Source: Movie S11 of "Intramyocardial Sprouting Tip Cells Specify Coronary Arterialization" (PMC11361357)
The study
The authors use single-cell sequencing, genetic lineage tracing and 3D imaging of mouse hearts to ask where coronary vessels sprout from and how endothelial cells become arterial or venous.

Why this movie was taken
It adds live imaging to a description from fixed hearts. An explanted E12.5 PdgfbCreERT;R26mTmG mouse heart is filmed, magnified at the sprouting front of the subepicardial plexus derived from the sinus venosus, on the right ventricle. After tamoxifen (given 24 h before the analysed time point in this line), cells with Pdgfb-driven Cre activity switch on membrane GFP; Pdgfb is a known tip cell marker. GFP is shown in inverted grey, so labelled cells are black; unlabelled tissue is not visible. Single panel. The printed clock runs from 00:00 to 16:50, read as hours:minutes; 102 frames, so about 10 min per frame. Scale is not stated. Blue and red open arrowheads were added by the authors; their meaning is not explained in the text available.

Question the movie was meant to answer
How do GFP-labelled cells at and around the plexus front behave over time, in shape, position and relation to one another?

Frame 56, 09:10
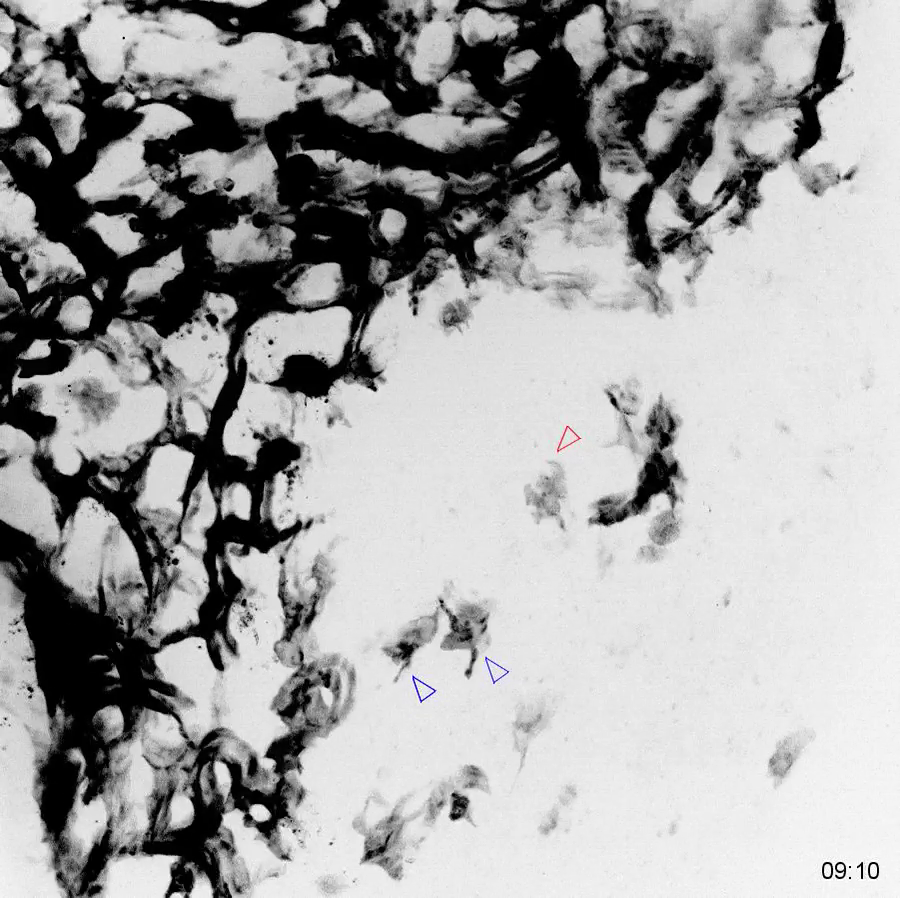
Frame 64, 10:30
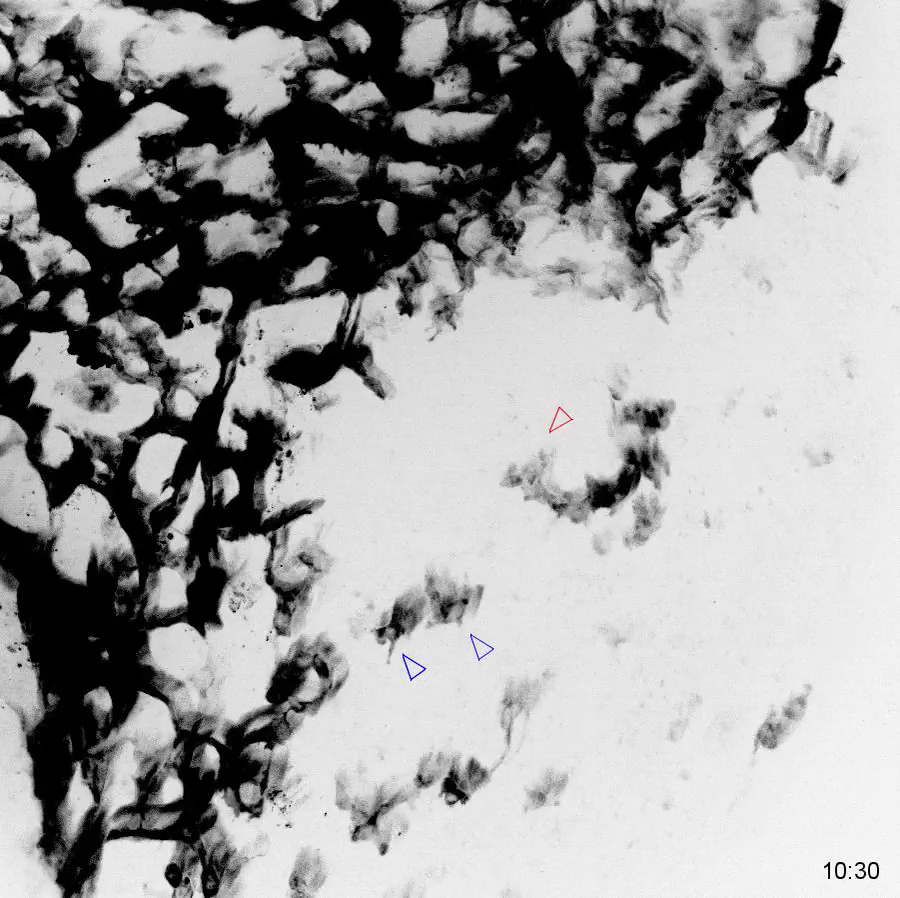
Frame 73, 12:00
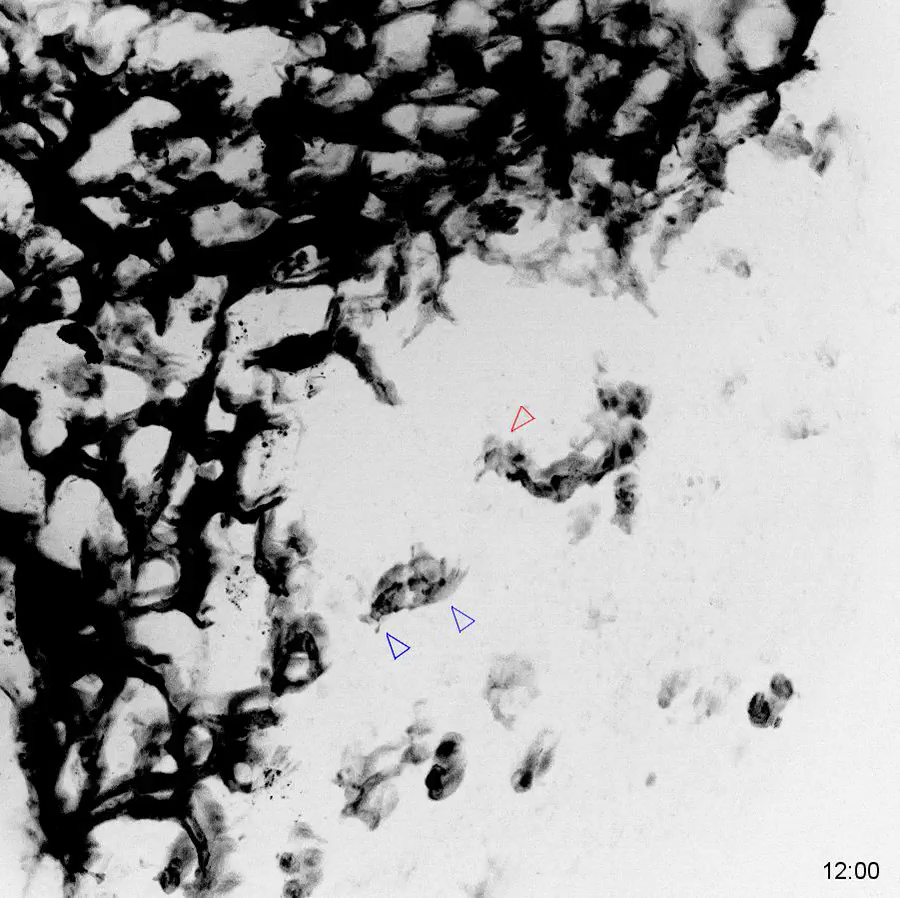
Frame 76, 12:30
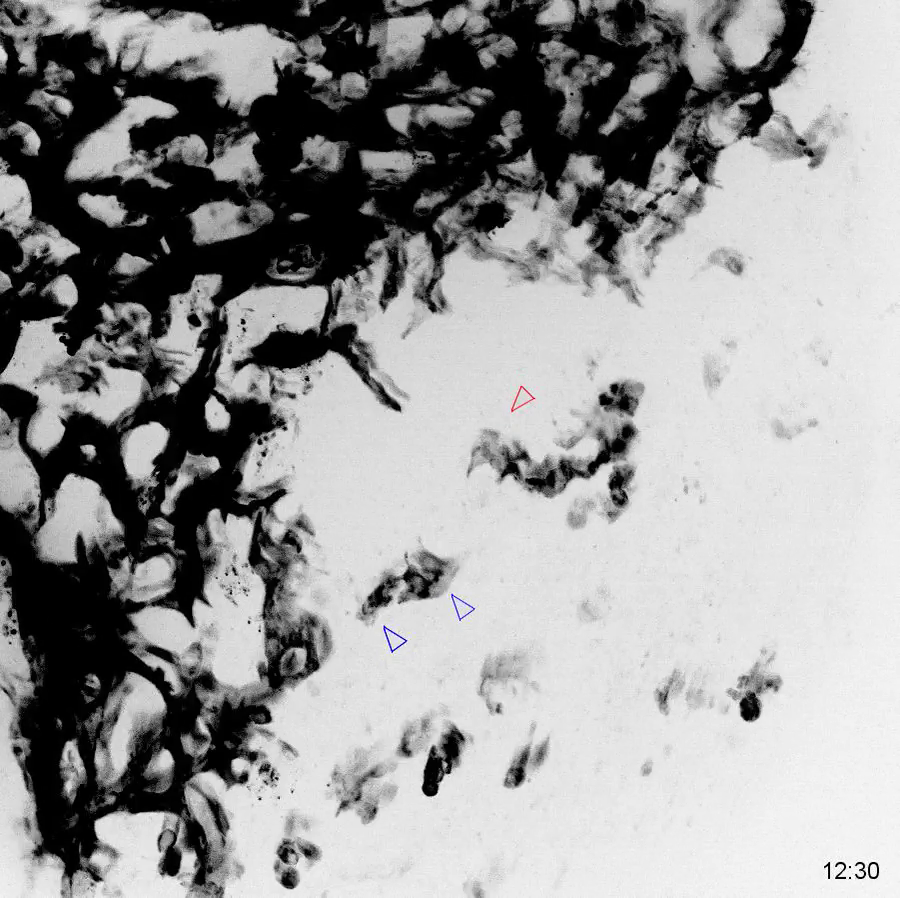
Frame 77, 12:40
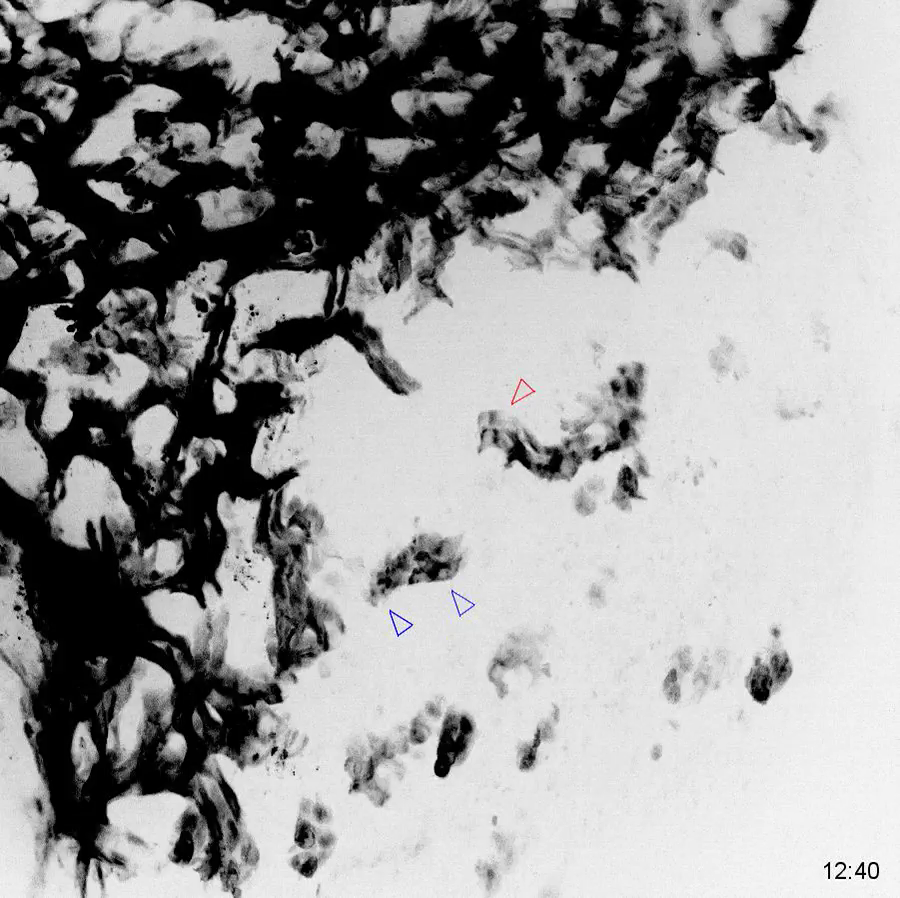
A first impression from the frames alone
A loop wall lets go at one end and a long sprout then leaves from its other end, possible reuse of an existing vessel wall to extend the front. Seen: at about 08:10-08:30 the thick cell or cells of the lower loop wall release the neighbouring bridge and taper to a free end. By about 10:00 a blunt process leaves the opposite, still attached corner, and by 16:50 it has lengthened to the edge of the red-marked group. The freed wall stays at the sprout root and later becomes ragged. Known: endothelial cells can reverse polarity and rearrange within sprouts and during pruning. Inference: loop opening may supply cells or membrane to the sprout, so pruning and extension would be one linked event. The two could also coincide by chance, because membrane GFP does not separate the wall cell from the sprout cell.

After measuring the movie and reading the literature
Vessel loop opens; link to sprout unproven
At the edge of a growing heart-vessel network, one side of a loop lets go and a long sprout later grows from its opposite corner, but a paler protrusion sat at that corner from the start and the freed wall stays behind, so the film does not show the old wall being reused.

Two things could not be tested: which cell makes the sprout (no nuclear label), and whether sprouts follow openings more often than chance. Everything below is one event in one heart.

The sequence is there. The lower wall of the corner loop closes only at frames 1-3 and lets go of the neighbouring bridge about eight hours later. The darkest path across that link goes from 12-16 at frames 42-44 to at least 196 from frame 51, while the wall's other link stays black. From about frame 60 a process leaves the attached corner and reaches 139 px by frame 102, near the red-marked group but not shown touching it.

Reuse of the wall is not supported. A paler protrusion occupied the same corner from frame 1 and was 55 px long at frame 5. Before release a grey seam separates it from the wall in 37 of 43 frames. The wall is still there at the end. Its free end pulls back (97 to 79 px), then grows out again to 112 px, away from the sprout, while the sprout lengthens. The protrusion gains no mass at release; its jump comes at frames 59-61, when wall area is not falling.

Some measurements speak the other way. The seam is lost as the release happens: 0 of 43 frames from 48 to 90 show it. I had read a pale seam by eye at frames 68-70 and withdraw it. The protrusion darkens at frames 48-50, and the wall loses about 365 px of area between frames 50 and 56. Rising saturation and a seam already fading beforehand could explain the first two, but a small transfer cannot be excluded.

Order in time also remains: release comes 1.3-1.8 h before growth. A permissive effect through tension or adhesion is possible. By eye, 1 of 2 releases was followed by a sprout and 1 of 2 sprouts was preceded by a release, too few to decide, and the second sprouting cell already had a free end.

The other movies are fixed hearts (legends). The paper uses this one only for endocardial tip cells reaching the plexus; Figure S6 could not be opened. The closest paper read, PMC4401649, describes one-ended release of a bridging cell in zebrafish. What is left as new is a single mouse-heart example. Multicolour labelling with nuclei, and a count over many loops, would settle it.

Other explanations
Wall cell or membrane feeds the sprout: about 10%. For: order; seam lost in 43 of 43 frames from the release; brief fall in wall area and length. Against: wall persists and re-extends; its loss (f50-56) is not matched in the protrusion (area 510-553 at f49-57, excepting 443 at f53), and the protrusion's gain (f59-61) is not matched by wall loss.
Permissive or mechanical coupling, release lowering tension or adhesion so that the waiting protrusion extends: about 20%. For: order and seam loss at release. Against: the protrusion was 55 px at f5 without release; base rate by eye is 1 of 2 releases followed by a sprout and 1 of 2 sprouts preceded by a release.
Right-hand strand adds a follower cell (not exclusive): possible; dark material abuts the sprout root at f64-74, not resolved.
Projection, focus or display making a false opening: under 5%. Explant stress causing the release: cannot be excluded.

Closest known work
Nearest: PMC4401649 (opened, passages), live zebrafish subintestinal plexus. The last bridging cell shrinks one contact to an extension, releases it and incorporates into the opposite branch; 50 of 74 loops were lost by regression. Same: one-ended release without loss of the cell. Differs: zebrafish, nuclei and junctions labelled, no sprout from the kept end in the passages read. Left as new: one unlabelled-nucleus example in a mouse heart explant, with a later sprout nearby.
PMC4401640 (opened): regression as migration-driven anastomosis in reverse, mouse retina and zebrafish; regressing cells bear filopodia; no linked sprout in passages read.
PMC3795766 (opened): zebrafish eye; sprout connection comes before pruning, the opposite order; some cell death.
PMC6045577 (opened): mouse cornea, pruning by retraction, daily imaging.
PMC8318303 and PMC4811760 not opened (abstract openings only).

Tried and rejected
Release as brightness or projection effect: rejected, opposite link stays black. A lasting pale seam between sprout root and wall: I read this by eye at f68-70, but measurement failed to confirm it (0 of 43 frames above 40 after f48), so it is withdrawn. Step of mass into the protrusion at release: not found. Base rate: only by eye at the lower-left front. Release 2: a strand piece leaves the ring above it at about f16-26 and then joins the dark cell below; no front sprout follows. Sprout 2: a pale process grows from one end of a dark cell by f26 with no release seen, but that dark cell already had a free end at f1, so it is not a clean intact-loop control. Gap values from f78 merge with debris and were not used.

